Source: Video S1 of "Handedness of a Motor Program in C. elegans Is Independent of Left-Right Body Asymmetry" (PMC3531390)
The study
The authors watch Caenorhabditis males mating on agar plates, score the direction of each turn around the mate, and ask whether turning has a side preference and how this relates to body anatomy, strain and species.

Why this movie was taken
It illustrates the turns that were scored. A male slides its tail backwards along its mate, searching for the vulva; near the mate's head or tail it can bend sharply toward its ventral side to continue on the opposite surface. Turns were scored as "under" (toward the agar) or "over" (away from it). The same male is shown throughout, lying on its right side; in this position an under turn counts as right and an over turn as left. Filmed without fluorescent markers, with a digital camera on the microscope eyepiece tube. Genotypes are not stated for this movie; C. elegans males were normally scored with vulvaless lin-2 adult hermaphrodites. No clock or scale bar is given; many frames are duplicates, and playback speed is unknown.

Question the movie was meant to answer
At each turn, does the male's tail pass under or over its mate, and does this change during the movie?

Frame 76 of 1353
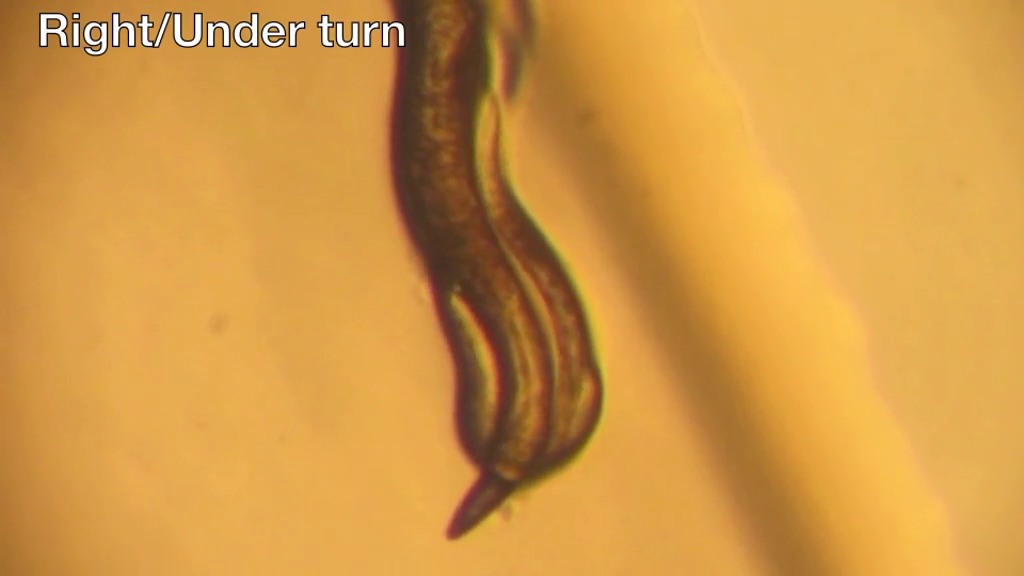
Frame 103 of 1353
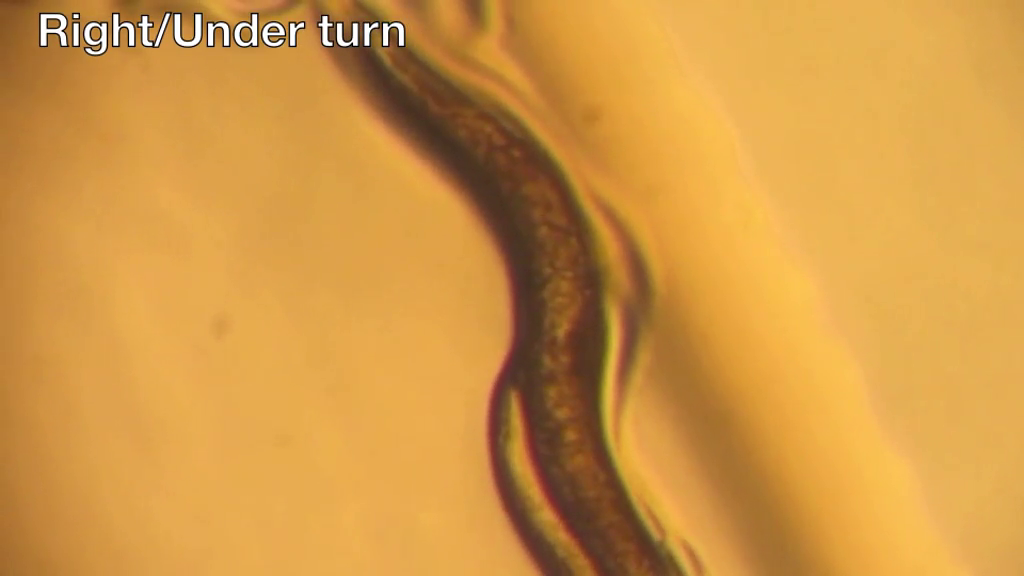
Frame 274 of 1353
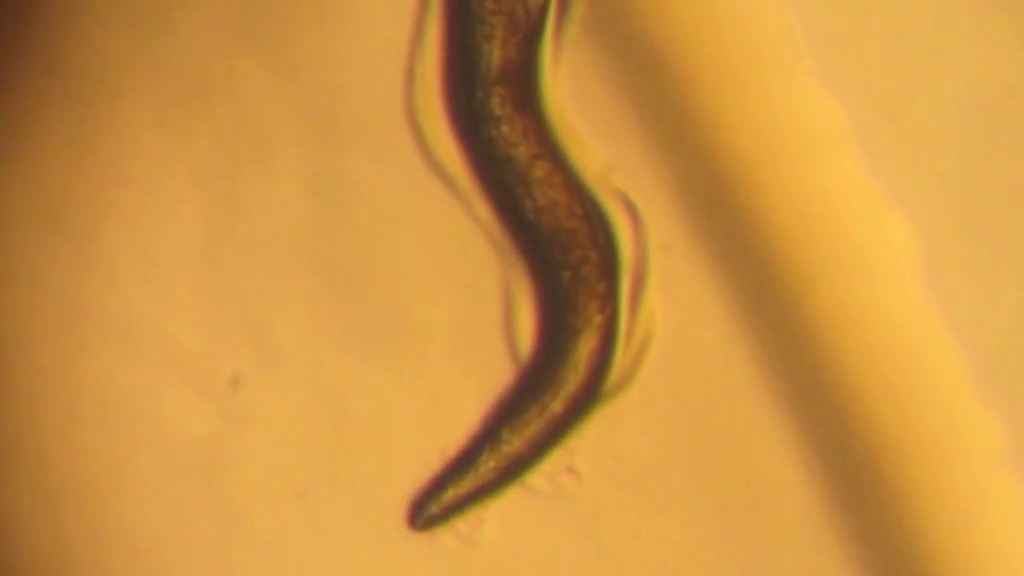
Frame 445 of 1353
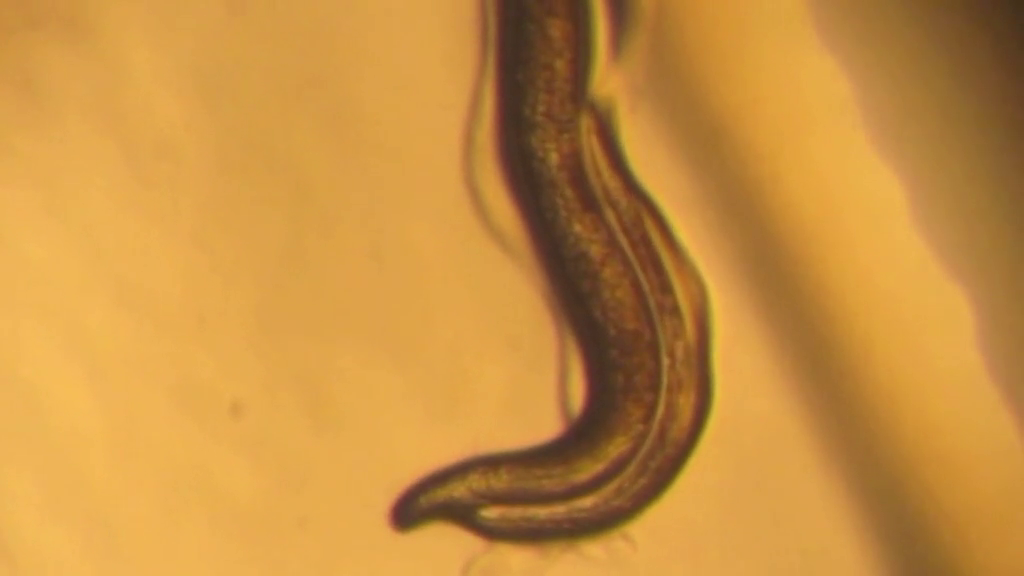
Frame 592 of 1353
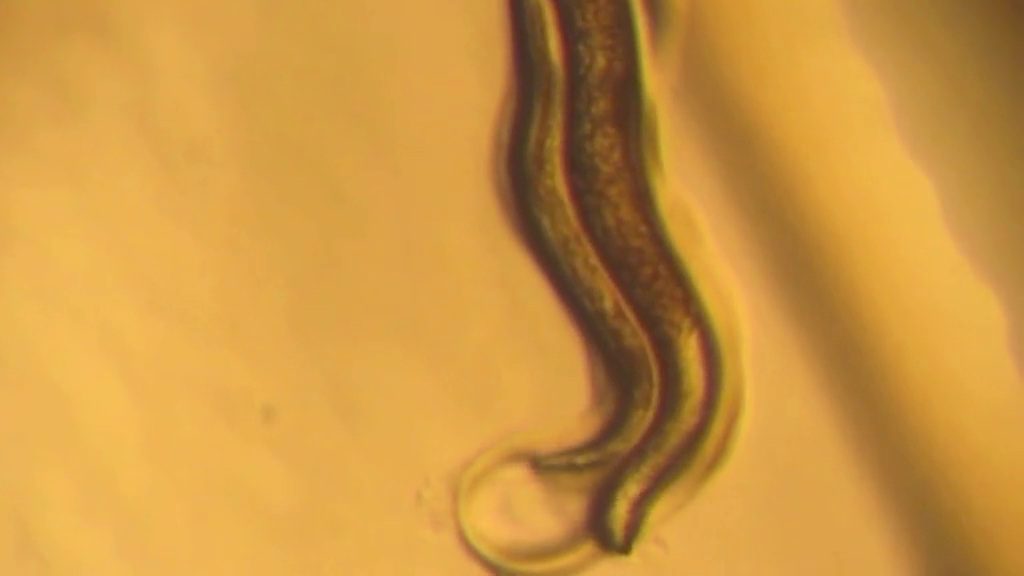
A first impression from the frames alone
Every circuit has the same rotational sense, which checks that the male never rolled over when his turn side changed. Seen from above, his leading tail goes clockwise round the mate in both sequences, and at head and tail ends alike. If his ventral side always faces her, his posture is fixed. A male backing clockwise with ventral side inward has his left side up, provided the image is not mirrored. That agrees with the stated right-side-down posture and with over meaning left. So the change from under to over is probably a real change in bending side relative to his body, not a rollover that swapped the meaning of the labels. The notes do not use this check.

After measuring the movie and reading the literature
Male circles clockwise throughout, so same side down
In all eight passages around the ends of his mate the filmed male worm moved clockwise, which fits the authors' caption that he lay on one and the same side while going first under and later over her.

Three things cannot be tested here: whether the camera image is mirrored, whether a male lying on his left would circle the other way, and, at this resolution, which surface of the male faces his mate. The conclusion covers one male in one movie.

A mating C. elegans male lies on one side and backs along his partner with the ventral tail surface against her, curling ventrally at her ends (PMC2715377; source paper). If he moves tail first with his belly inward, the side he lies on fixes his circling direction. The first reader used this to ask whether the change from under to over turns hid a rollover.

All eight visible passages around the mate's ends are clockwise, three in the first sequence and five in the second. In six the tip can be followed round, sweeping 153 to 214 degrees clockwise by hand reading. The first passage of each sequence is caught late; the tip measure on the very first gave -4 degrees, uninformative. Automated flow agrees clearly in the first sequence (82% of 60 intervals) but weakly in the second (57% of 51), with some negative windows while the tip visibly advances clockwise. The second sequence therefore rests on the visible passages.

The two sequences are joined by a blur dissolve, so time is missing. One half is not mirrored relative to the other: the agar ridge leans 24-28 degrees in the first and 28-29 in the second, with the same lopsided profile. Depth order does change: the mate's outline runs over the male at frames 217-244, while his coil covers or crosses her tip at 814-844 and 1309-1336. Trailing ends look like a rounded head, but the leading tail fan is not resolved, so tail-first movement rests mainly on the paper.

I accept, as inference, that he had the same side down in both sequences (about 0.95) and that his turn direction changed. That this was the right side agrees with the geometry of an unmirrored image but depends mostly on the caption. Why he changed is untested.

The result is ordinary. The legend already says that the same worm lies on its right side throughout, Methods record the contacting side, and Figure 1 shows both turns in that posture. Figures 2-5 and Table S1 give bias scores; Figure S1 could not be opened. Only the use of circling sense as a check is left, a geometric corollary not found in the papers searched.

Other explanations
1) Rollover during the cut, swapping label meaning: needs anticlockwise passages in sequence 2 (0 of 5 seen) or one half mirrored (ridge test against). About 0.03. 2) Whole movie mirrored: leaves the comparison intact but would make him left-side-down against the caption; not excluded by pixels. About 0.07. 3) Rolled and rolled back during the cut: untestable, and leaves the claim intact. 4) Dorsal contact or head-first movement in one sequence only: contrary to established behaviour, not resolved in pixels. About 0.02. 5) Clockwise circling as a behavioural preference: not supported; the sense is geometrically fixed by which side is down.

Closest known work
PMC3531390 (source, opened) is nearest: it states same male, same side down, and both turn types. What is left is only the use of circling sense to confirm this. PMC2715377 (passages opened): ventral-contact backing and ventral turning, the premise of the check; the passages say nothing on side down. PMC7255866 (opened): turns over or under the hermaphrodite, no side scoring. PMC8374539 (passages opened): ventral-curl turns. PMC5104504 (passages opened): cites the right-turn bias. PMC10837012 (keyword passages): mating posture, no circling sense found.

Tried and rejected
Rim optical flow as sole evidence: too weak in sequence 2 (57% clockwise). Tip angle for the first turn: -4 deg, uninformative. First ridge fit by dark minimum: failed in sequence 1, replaced by gradient direction. Identifying the leading end as tail by shape: not resolved. Gut/gonad side for absolute posture: not attempted; not resolvable by eye. Figure 1 as replication: rejected, apparently the same footage. Six searches returned no paper describing this check.

